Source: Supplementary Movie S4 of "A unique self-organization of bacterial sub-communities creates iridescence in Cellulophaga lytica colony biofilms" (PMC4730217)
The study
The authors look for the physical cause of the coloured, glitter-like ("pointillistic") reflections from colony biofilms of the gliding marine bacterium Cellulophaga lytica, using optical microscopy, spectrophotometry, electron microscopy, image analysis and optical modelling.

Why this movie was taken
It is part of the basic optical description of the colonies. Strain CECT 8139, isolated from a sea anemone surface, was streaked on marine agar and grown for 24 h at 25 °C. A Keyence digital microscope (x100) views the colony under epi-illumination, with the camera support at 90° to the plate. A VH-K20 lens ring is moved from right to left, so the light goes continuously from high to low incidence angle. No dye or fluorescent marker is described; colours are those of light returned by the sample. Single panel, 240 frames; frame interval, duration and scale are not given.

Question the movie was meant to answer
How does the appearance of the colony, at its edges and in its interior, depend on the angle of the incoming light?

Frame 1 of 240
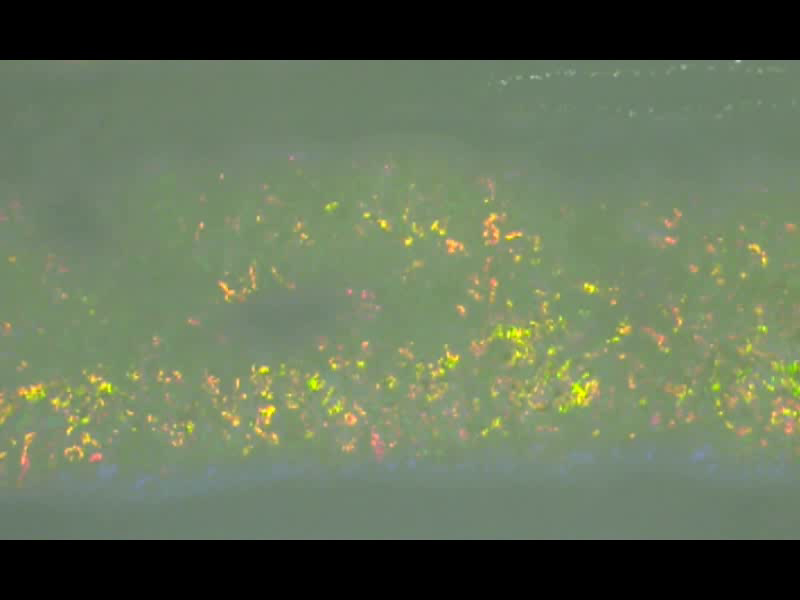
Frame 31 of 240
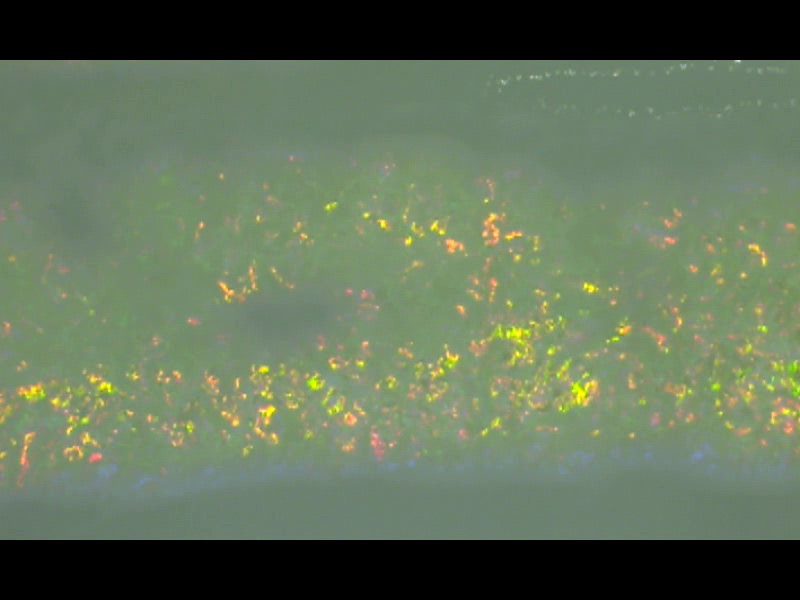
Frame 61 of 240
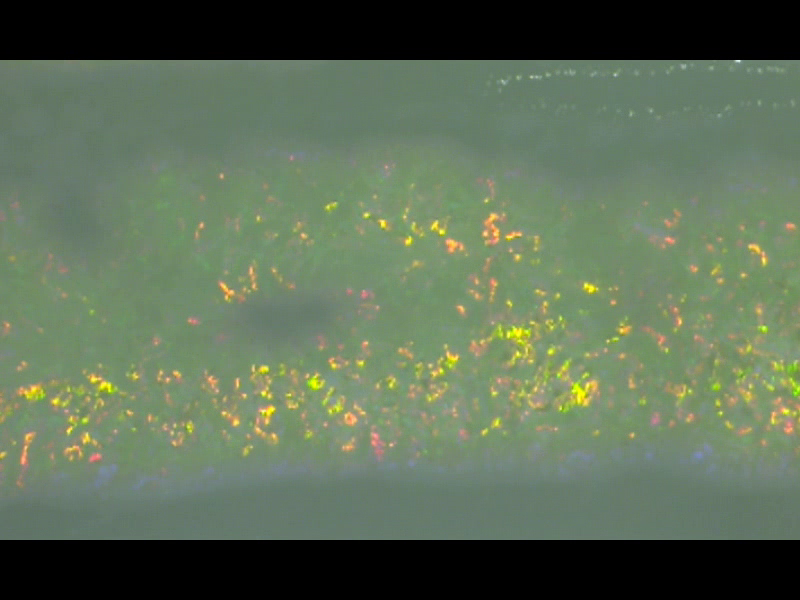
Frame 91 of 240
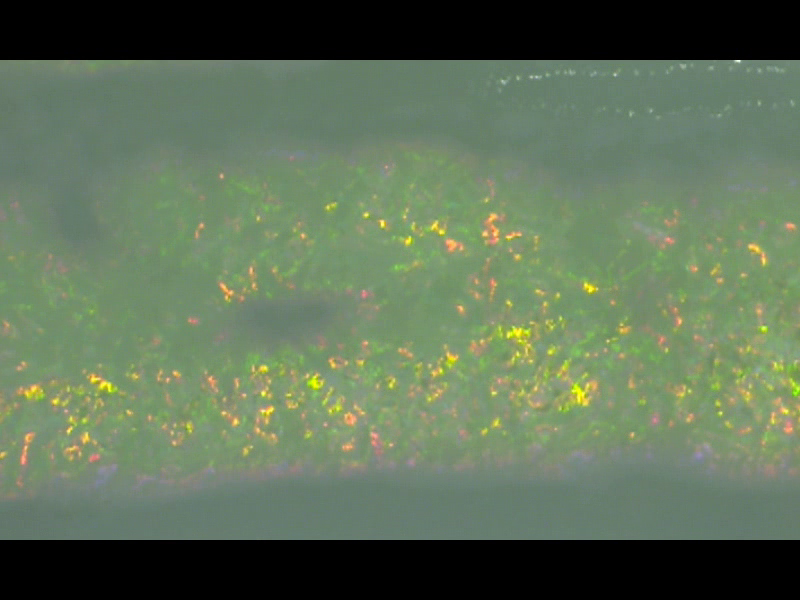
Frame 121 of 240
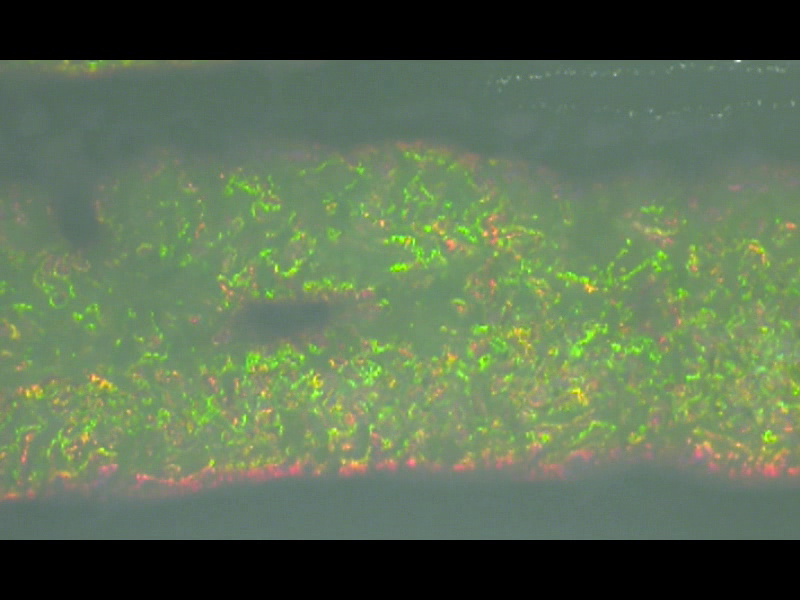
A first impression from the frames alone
Individual domains seem to drift to longer wavelengths before they fade, so the interior's apparent shift to shorter wavelengths may be a change of population. Seen: several persistent early domains change hue in place. Some return light between the middle and yellow wavelengths at frame 1, are distinctly longer by about frames 62-96, and are longer still as faint remnants at 103-123. Domains in the far lobe that start at orange wavelengths end nearer red at 110-123. Some later strands also drift: those bordering the gap and the loop above it are purely middle-wavelength at 103-117 and more yellow by 139-164. The rim also ends longer than it began. Inference: each lattice may shift toward long wavelengths as the light moves, while the interior average moves the other way because a second set of cell groups enters at its own shorter wavelength. This revises the notes, which stressed little shift within domains and opposite behaviour of edge and interior. A common direction of shift would need less difference between edge and interior lattices than the notes proposed. The bare agar does not turn redder over this stretch, so a global white-balance drift is a weak explanation. Blending of a fading domain with neighbours remains possible.

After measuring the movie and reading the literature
Glints redden slightly while the colony turns green
In one filmed colony, about four in five of the early coloured clusters of bacteria became slightly redder as they faded under a moving lamp, while the colony interior turned green because different, greener clusters lit up; a colony on another medium showed the opposite small drift.

A gliding marine bacterium packs its cells into small ordered patches that flash colour. When the lamp moves from high to low incidence, this colony's interior goes from yellow-orange to green and its edge from blue to red; the source paper plots both trends for a similar field (Fig. 2). The first reader proposed that single patches drift the other way from the interior, so that the interior change is a change of cast.

The proposal cannot be tested fully here, because there are no spectra, no measured angles and no second sweep on this medium. The one sister sweep, on CYT agar, goes against a general rule: red fades faster than green in 353 of 369 patches. Supplementary images of other marine-agar fields also go from cyan to green.

Within this movie the core holds. Each neighbourhood was fitted as early pattern plus late pattern plus background. Red outlasted green in 184 of 241 early patches at frame 91 and 191 of 241 at frame 112, and in 149 of 188 never-clipped patches. The median shift is +0.25 log2 units at frame 112; an artificial cross-fade gives zero and an injected shift is recovered. Neutral glints keep their colour through a nine-fold brightness change and the agar loses red, so lamp or camera drift does not explain it. Faster loss of greener pixels predicts no shift. The effect is small, some 2-4 nm if the band is narrow, depends on background removal after frame 100, and is barely visible in raw colour before frame 96.

Replacement is the larger effect. Early and late patches share 778 of 13,179 pixels, fewer than in any of 90 shifted placements, while patch light moves more than two log2 units toward green.

The extensions are weak. Strands without early light redden a little while brightening, in 67% of 137; the gap-border and loop strands as groups do not. The rim exchanges blue for red and does not slide through intermediate hues.

The cause is untested. Ordinary lattice dispersion is likely: a patch's band slides while its tilt and spacing decide when it is lit. Related Flavobacterium colonies obey grating and cosine relations as ensembles, and the source model has wavelength changing with domain rotation. Which relation gives the sign seen here depends on an angle convention that the paper does not define. What remains new is following individual patches, in one colony.

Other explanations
(a) Lamp colour, white balance or intensity-dependent camera response: glints keep their colour over a 9-fold change and agar moves the other way. It could contribute in S5, which has no glint control; its dark zone lost 0.11 of the 0.33. About 0.05 for S4.
(b) Blending of unresolved greener and redder parts: reweighting predicts no shift, bright pixels of all starting hues redden, and blurring keeps the effect. Mixtures below optical resolution, or several stacked lattices in one spot, cannot be excluded. About 0.15.
(c) Over-subtraction of green haze: raw agar-normalised colour does go greener by 100-112, so the result at those frames depends on background removal; the unmixing null is zero and drift is present by frame 60, when the late weight is 0.01-0.02. About 0.1.
(d) Cross-fade of two lamp states: a two-state fit leaves 17-20% of R and G variance unexplained at 111-117 and needs R and G to fade unequally; a sweep is favoured.
(e) Cell movement: displacement up to 0.25 px over frames 1-110; the paper says images were captured in seconds. Unlikely.

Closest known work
Nearest: PMC4730217 (opened; source): same strain and set-up, pooled angle-dependent hue, modelled dispersion with domain rotation.
PMC7276552 (opened): Flavobacterium IR1; grating equation for diffraction spots, cosine shift of the specular band, tilted domains; ensemble goniometry at the colony centre.
PMC3531331 (opened): Cellulophaga spectra against detection angle at fixed incidence; ensemble.
PMC10425352 (opened): C. lytica DSM 7489 mosaics; describes angle-dependent intensity of discrete wavelengths; no tracking in the passages read.
Left as new: following individual domains through a lamp sweep, and the split between replacement and a small opposite drift, in one colony. PMC9131120, PMC7784876, PMC12376047: abstracts only.

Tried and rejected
Raw R/G without background removal: mixes in greening haze and reverses after about frame 100. Cross-fade with per-channel weights as a null: invalid, its weights carry the effect; replaced by a common-weight synthetic mix. Isolated-domain subset: only 6 domains (+0.39 at 90, wide CI). Late-strand red lag at half-rise: 1.2 frames, 55% positive, near nothing. First overlap figure in a check mixed whole-frame and interior areas; replaced by shifted placements. S5 background-subtraction analysis replaced by unmixing; it gave the same sign for R/G. A check gave no output; redone as a check.

